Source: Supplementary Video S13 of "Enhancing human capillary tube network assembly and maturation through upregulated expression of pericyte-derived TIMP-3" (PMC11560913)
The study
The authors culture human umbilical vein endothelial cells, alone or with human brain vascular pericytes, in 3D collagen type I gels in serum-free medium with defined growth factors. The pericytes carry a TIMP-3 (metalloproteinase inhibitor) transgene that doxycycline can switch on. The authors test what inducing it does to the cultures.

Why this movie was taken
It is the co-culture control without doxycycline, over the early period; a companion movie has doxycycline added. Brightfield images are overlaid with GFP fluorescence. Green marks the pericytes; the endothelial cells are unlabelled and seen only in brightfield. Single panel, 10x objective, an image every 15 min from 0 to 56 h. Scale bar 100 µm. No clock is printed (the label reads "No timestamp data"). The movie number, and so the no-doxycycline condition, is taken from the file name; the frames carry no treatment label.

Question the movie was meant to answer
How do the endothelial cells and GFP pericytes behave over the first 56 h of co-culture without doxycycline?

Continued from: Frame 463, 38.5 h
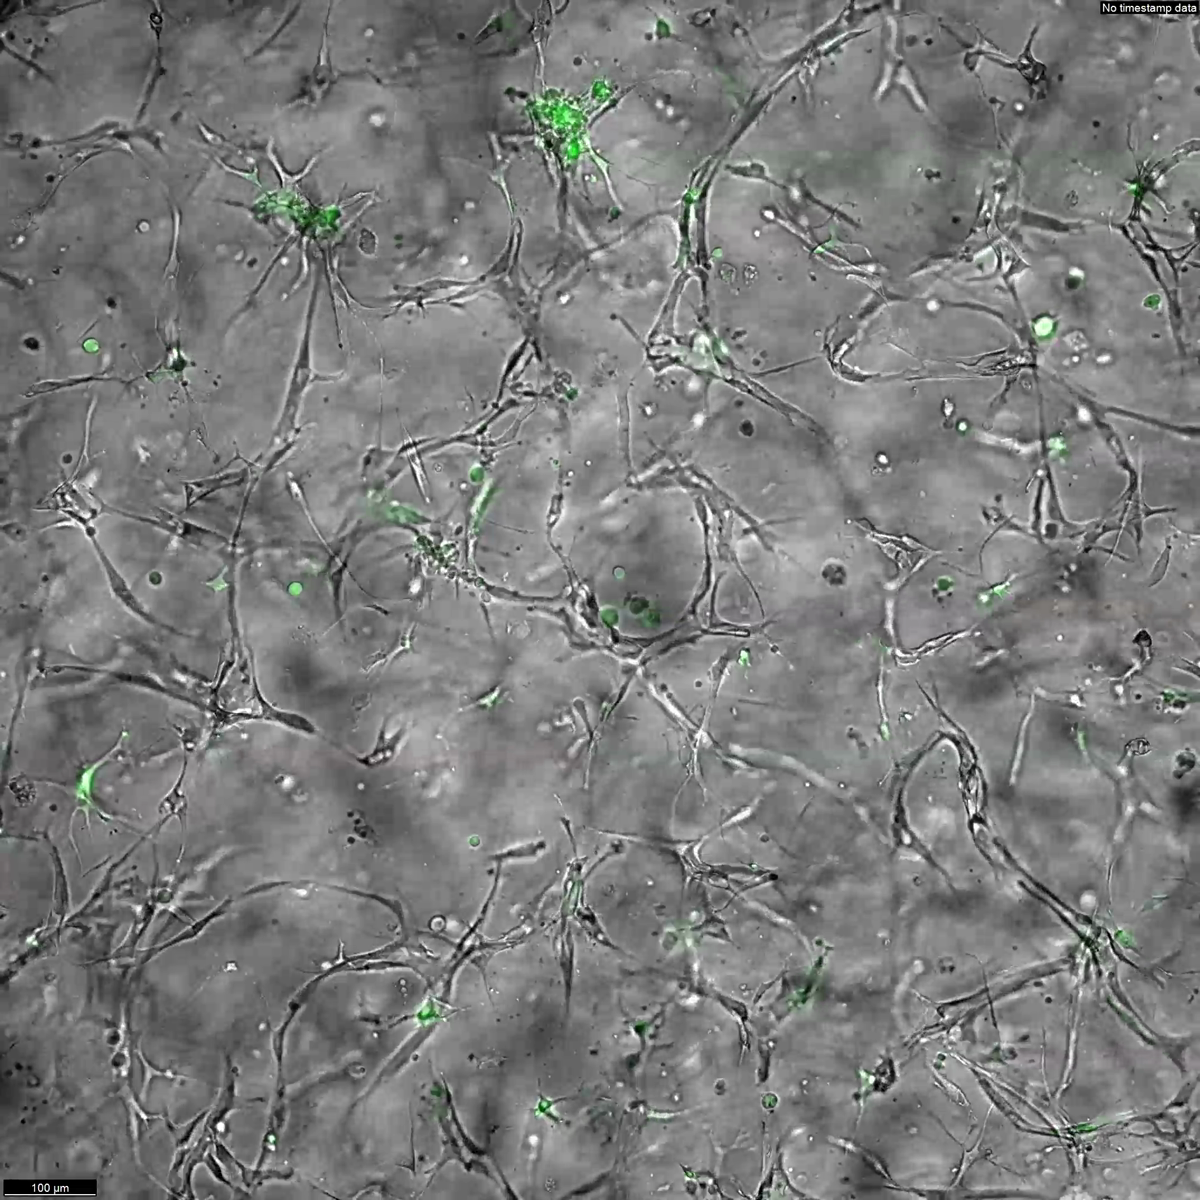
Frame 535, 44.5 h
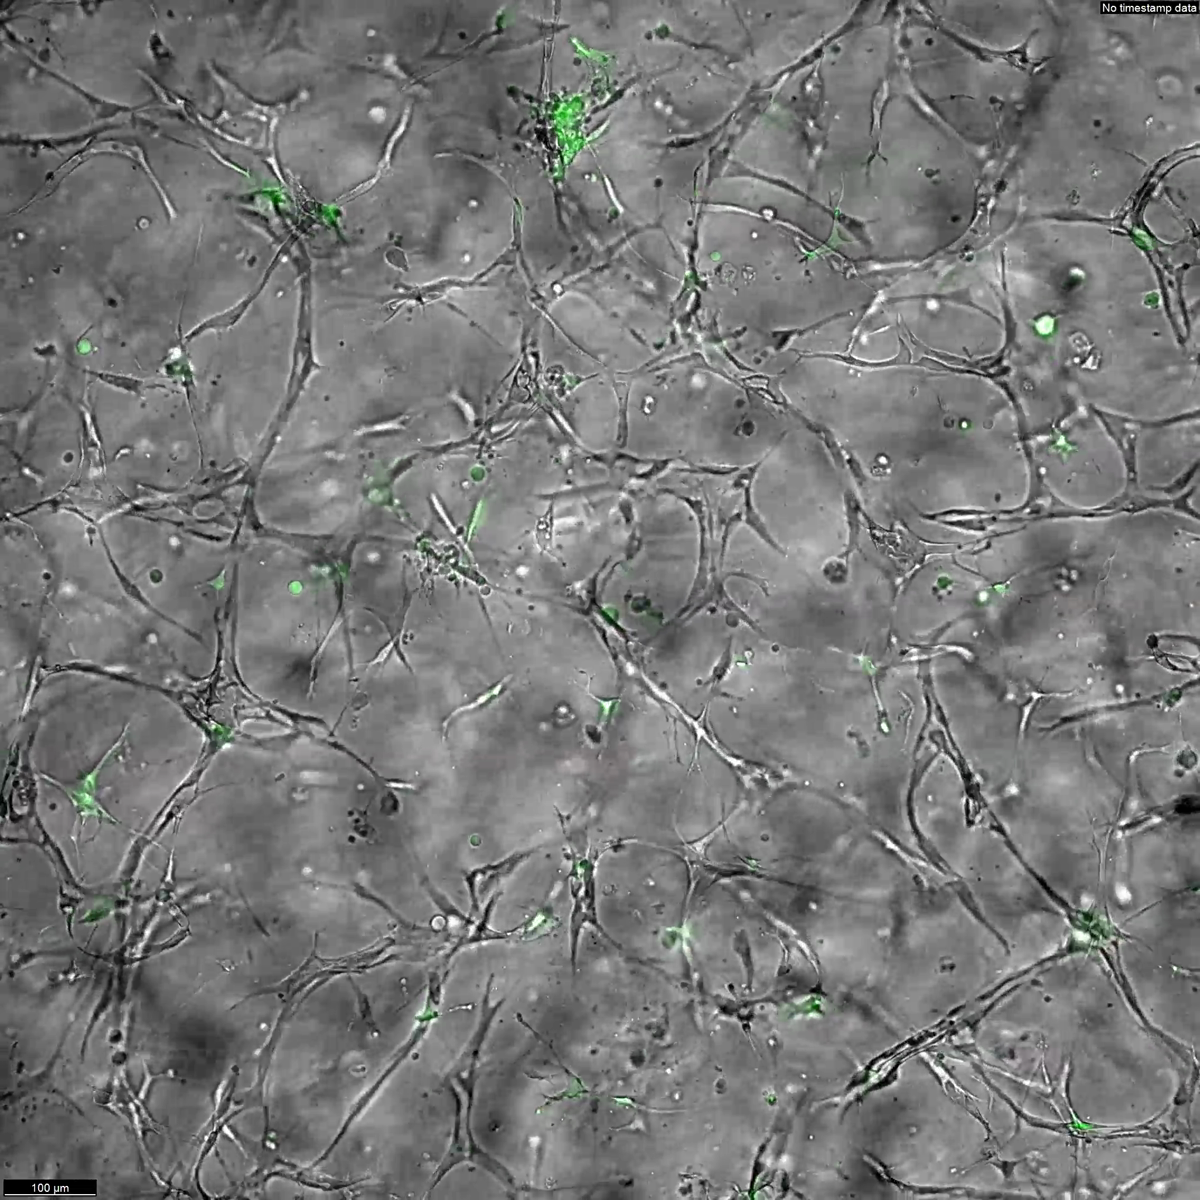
The endothelial cells are closing branched cords into a polygonal mesh. At the lower right, the arch's upper tip grows to a short horizontal segment by about 41.5 h and stays attached, while that segment's older link to the node above thins. The diagonal cord from the upper-centre node now reaches that same node, and on the right a horizontal cord connects descending ones, enclosing rounded spaces. Tension through collagen probably straightens loaded paths while weakly loaded ones retract: the central loop's lower edge fades as the cord leading away from it thickens. Lumens remain unproven.

Pericytes now lie more often at cord junctions. GFP concentrates on the lower-right mixed node, and pericytes appear on cords and nodes at the lower left, though some may have entered focus rather than migrated there. From about 41.5 h an elongated pericyte emerges from the far side of the uppermost clump, a further case of slow release. The pericyte aligned at 33 h stays put: the thread below it is lost by about 43.5 h, but the strand above remains, and a second GFP-positive pericyte lies on that strand's upper end from about 39.5 h, so the strand now holds two. Coverage is still patchy.

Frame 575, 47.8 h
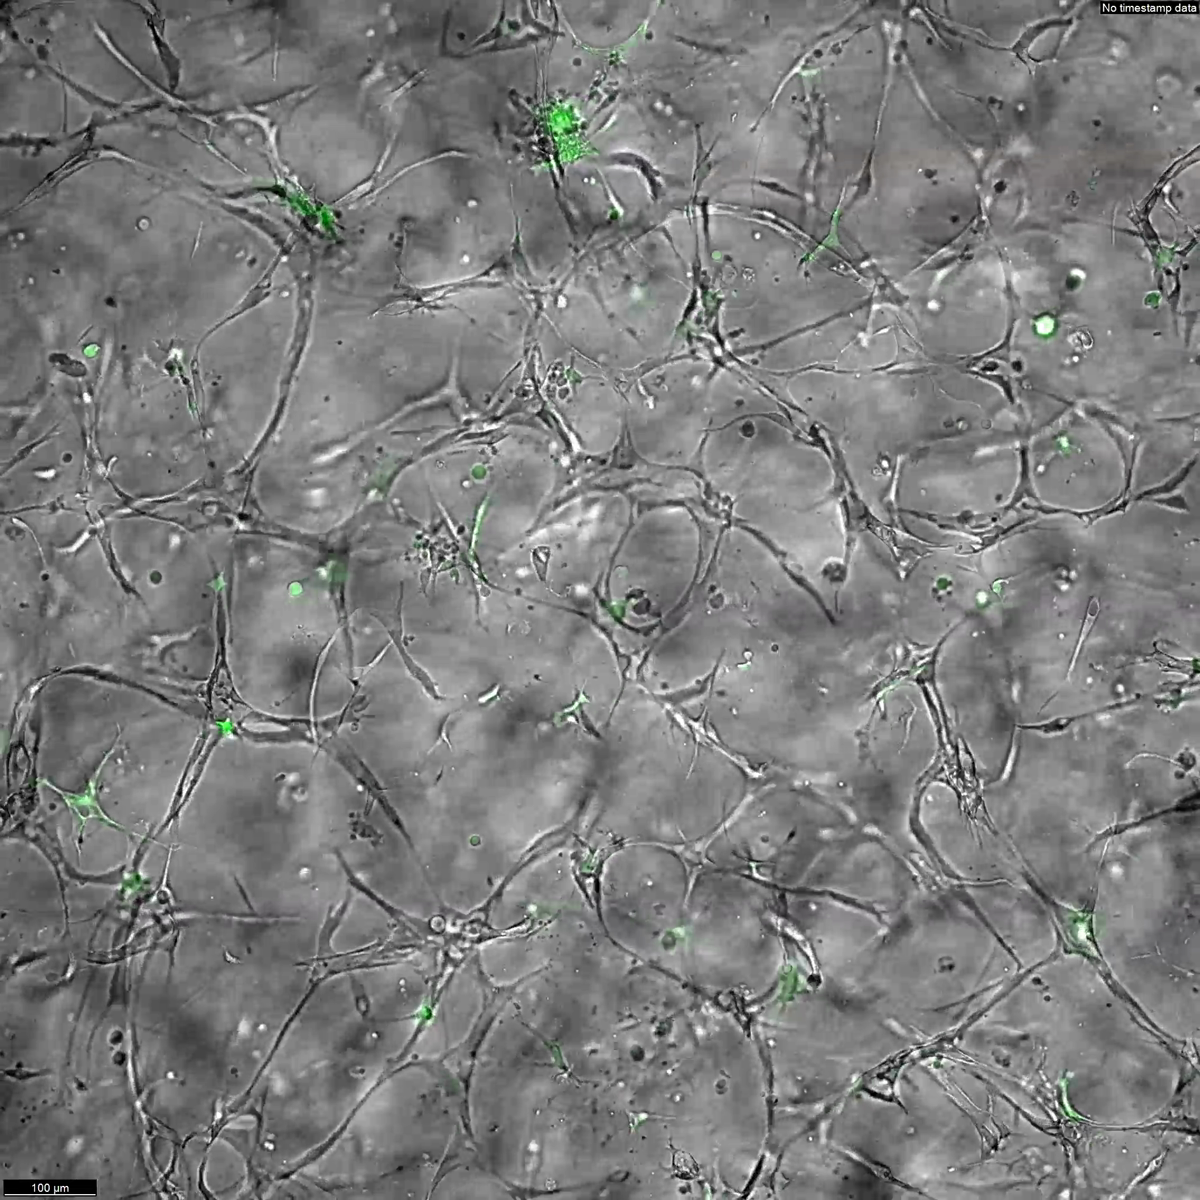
The endothelial cells keep closing the mesh by redistributing cells along it. Near the centre, branches now complete an oval ring with a pericyte at its base, and another ring closes at the right. At the lower centre, a curved cord extends from the branched node to the group below it.

The thick cord feeding the lower-right mixed node changes sharply after about 46.2 h: its cells bunch into a wrinkled, spiky mass while the stretch below thins. Actomyosin contraction or backward migration could do this. The thickening I described at 38.5 h was therefore temporary, fitting mobile cells better than a stable lumen, though matrix tunnels may remain.

Pericytes rearrange quickly at the same time. Of the two sharing a strand right of centre, the compact one leaves the position it had long held between about 47.2 and 47.8 h, and by 47.8 h GFP arcs from the strand to the upper end of the bunched cord, so pericytes are moving into a junction themselves. Near the lower centre, another swings from lying horizontally to sit beside the end of a pale-cored endothelial segment between about 46.8 and 47.2 h. The elongated pericyte above the uppermost clump now lies along a curved strand. Pericytes occupy junctions without coating the cords.

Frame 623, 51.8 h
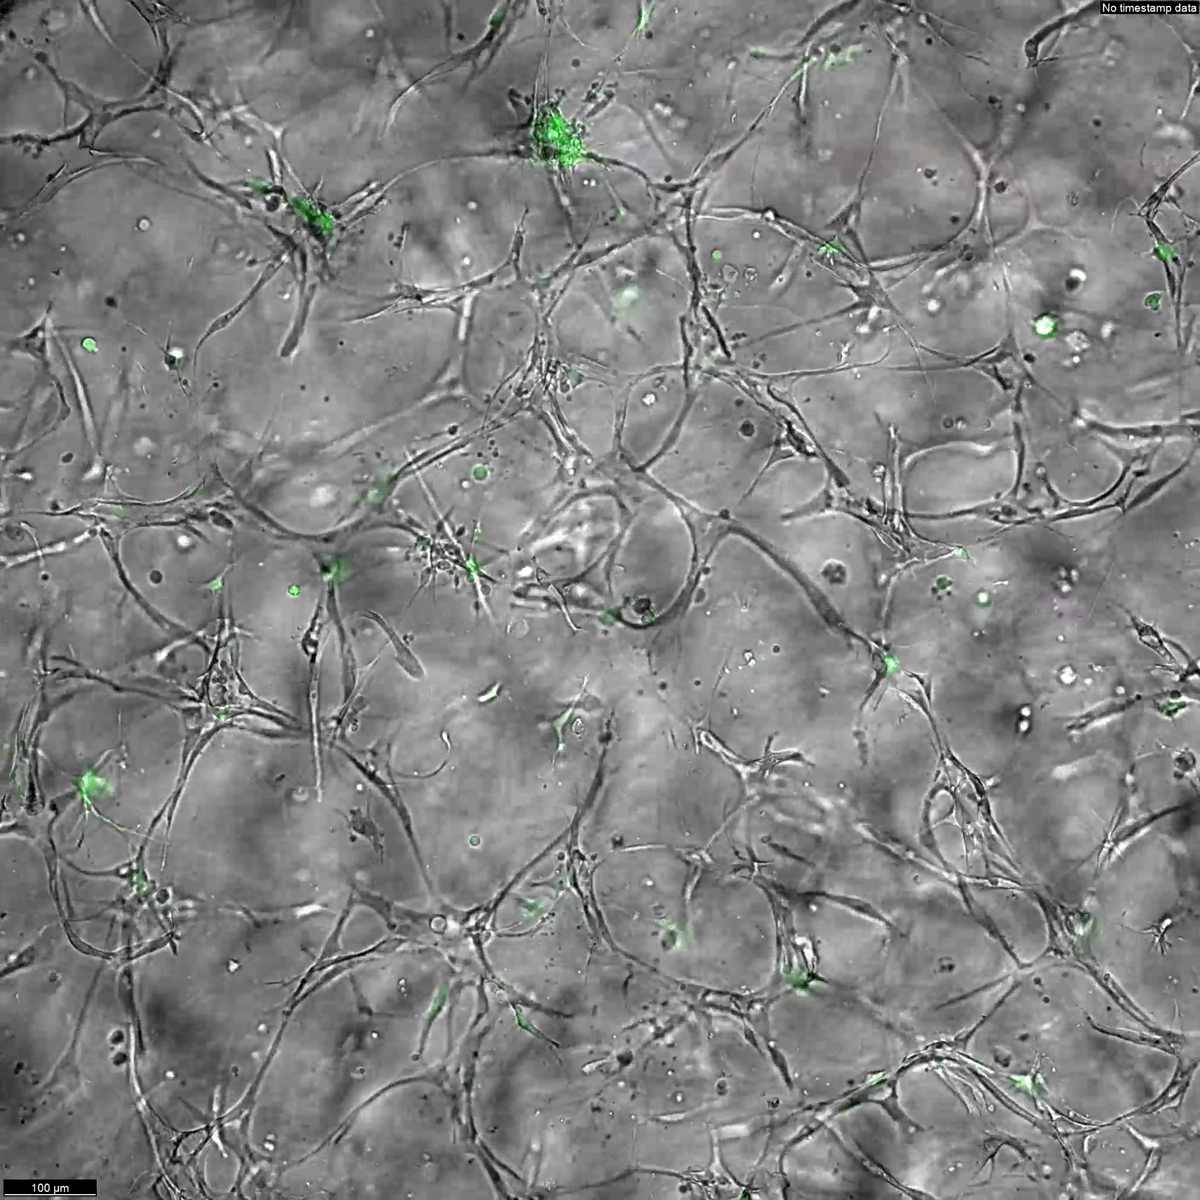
The endothelial cells are rebuilding a route through the region that had contracted. The smooth cord descending from the central oval ring extends to the upper end of the bunched strand by about 50.5 h, and the link holds to 51.8 h, when a thin strand from the right-hand cords also meets there. Below it, the bunched cells spread into a longer, lacy strand, so the contraction was partly reversible, perhaps as the new connection restores tension.

A pericyte sits at this junction. After moving in from the neighbouring strand, its GFP-positive body gathers at the bunched strand's upper end by about 49 h and rounds up as the endothelial cord arrives, so both cell types approach the junction, pericyte first. The pericyte could guide or anchor the cord, or both could follow the same aligned collagen. It marks the junction without coating the cords.

Turnover continues: the long vertical cord below the upper-left clump breaks after about 50.5 h, leaving a stump, and the right-hand ring loses its upper arc. The uppermost clump remains compact, with endothelial cords now reaching it on both sides. Lumens remain unproven.

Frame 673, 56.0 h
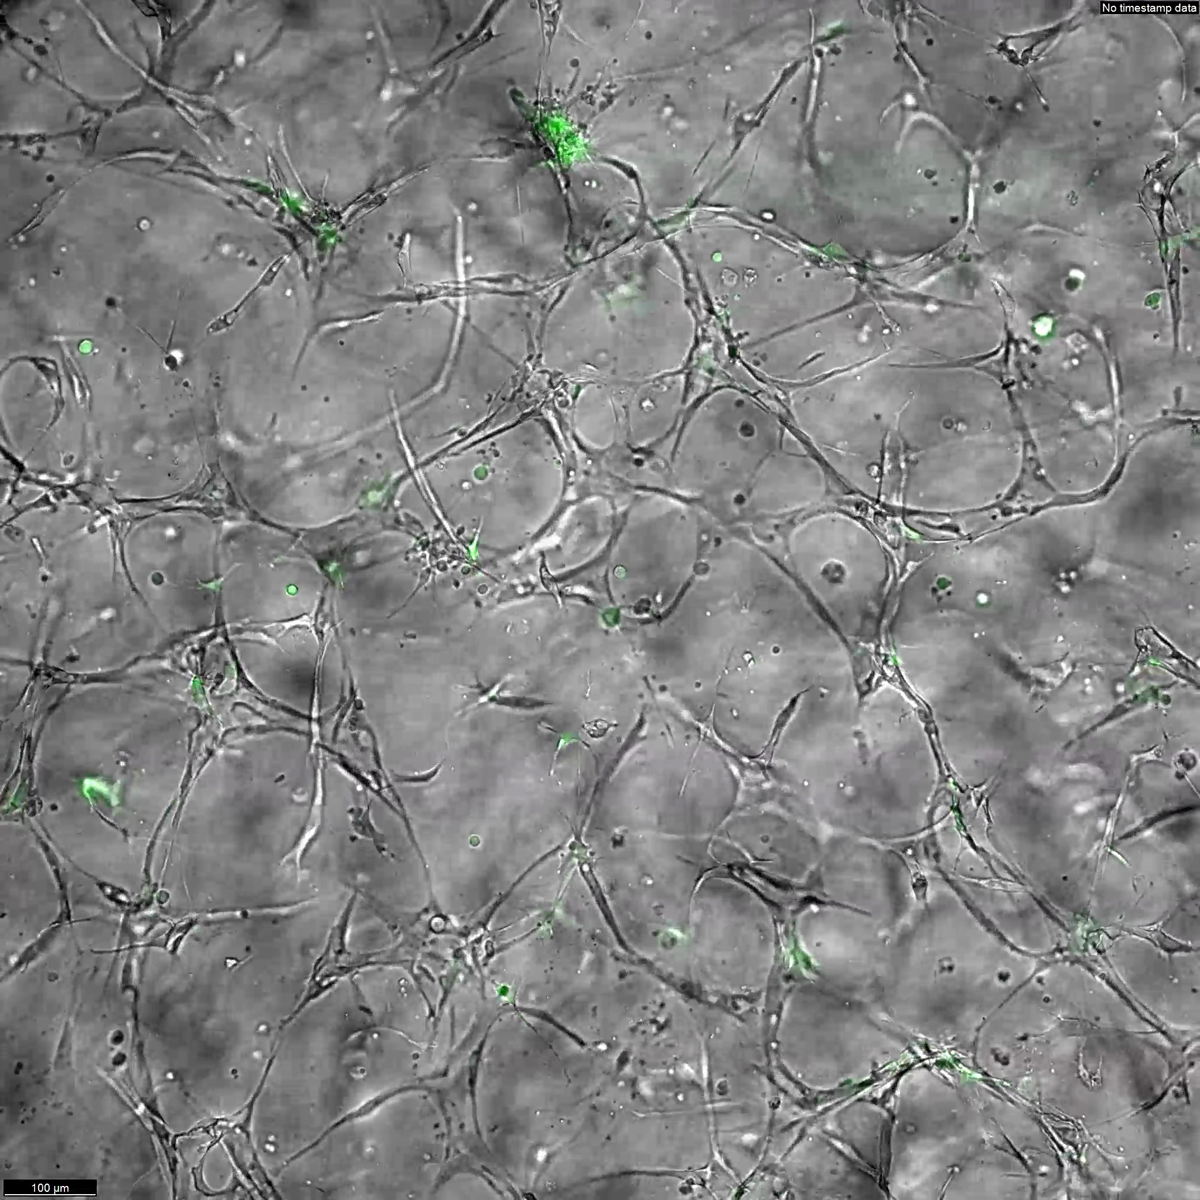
The endothelial cells are reinforcing the rebuilt route. The thin strand running from the right-hand cords down to the pericyte-marked junction thickens from about 52.5 h and is a broad cord by 53.9 h, when a new arch also links its upper end to the central diagonal cord, enclosing a small rounded space. Probably more cells move in along a collagen track or matrix tunnel; in related cultures, existing tunnels let endothelial cells migrate without further MT1-MMP activity (PMC9441561). Below the junction, the lacy strand draws into a narrower cord, while the oval ring's lower right arc thins, so repair and pruning still run together.

The junction's pericyte stays put, its GFP less compact. A second GFP-positive pericyte appears within the lacy strand by about 53.2 h and then lies along it, though it may partly have come into focus. On the lower-right arch, GFP spreads along the cord's crest, the fullest association so far.

At 56 h, without doxycycline, the culture has a connected but changeable network with patchy visible pericyte association. GFP-positive area is under a tenth of that at 0 h, partly because cells have dimmed, so coverage may be underestimated. The uppermost clump keeps a compact core; lumens and continuous coats are unproven.

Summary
Endothelial cells build a network in collagen by extending processes, joining neighbours and pruning weak links. Integrin grip, actomyosin tension and MT1-MMP proteolysis probably drive this, as known from related cultures. Most endothelial cells are round and single at 0 h, then carry long processes by about 3 h. They form multicellular cords around 8 to 10.5 h, branched groups by 15 to 25 h, and polygonal meshes with rounded spaces by 44.5 h. Connectivity rises although individual links fail: a multi-armed node dismantles between about 30 and 33 h, and a route on the right contracts after 46 h, then is rebuilt and thickened by 56 h.

Pericytes lag and move in episodes. Most are round or clumped at first, many turn spiky by 10 to 15 h, and elongation becomes more common from about 22 h. One shifts about 55 µm along a pale strand to an endothelial branch point by 12 h, and a round one keeps contact with an endothelial stalk from about 10 to 35 h. The uppermost clump keeps a compact core but releases pericytes onto nearby cords from about 25 h; the upper-left one loosens into a cord hub; the one left of centre becomes granular and loses most of its GFP.

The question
The movie answers this partly. Without doxycycline, endothelial cells clearly progress from scattered singles (0 h) through cords (15 and 24.8 h) to a connected, still changing mesh (44.5 and 56 h). An endothelial-only movie from the same study passes through similar stages, so early assembly probably does not need pericytes. Pericytes mostly travel short distances and associate with cords patchily, often at junctions; the lower-right arch at 56 h is the fullest example. Continuous coating is not shown, but GFP-positive area falls about 12-fold, in part because cells dim in place, and a second GFP-pericyte co-culture fades similarly, so coverage may be underestimated. One focal plane cannot prove contact or exclude pericytes drifting into focus. Lumens, tunnels and tip identity stay unresolved, and basement membrane is not visible. TIMP-3's effect needs a quantified comparison with the doxycycline movie.

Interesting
Approach runs both ways. Endothelial cells reach a stationary round pericyte at the lower right, whereas at the right-hand junction pericyte GFP moves in at about 47 to 49 h and the endothelial cord arrives at about 50.5 h. Pericytes may anchor or attract cords, or both may follow the same collagen. Confidence is moderate for the order and low for attraction. Compare 3D-tracked approaches with randomised pericyte positions, then ablate junction pericytes.

Some GFP-positive cells stay round and nearly fixed, such as one at the upper right from 0 to 56 h, and a speckled one right of centre that shrinks and loses GFP between 25 and 30 h without moving. They could be dying, poorly attached or insensitive to endothelial signals. Confidence is high for persistence, low for cause. Viability dye, β1 integrin staining and PDGFRβ staining would separate these.

The left-of-centre clump is mostly granular, weakly GFP-positive remains by 44.5 h, yet a bright elongated pericyte stays at its edge to 56 h, so some cells probably spread while others round up or lose GFP. Confidence is moderate; death, dispersal, bleaching and focus remain alternatives. Nuclear tracking of pericytes with a caspase reporter would test this.

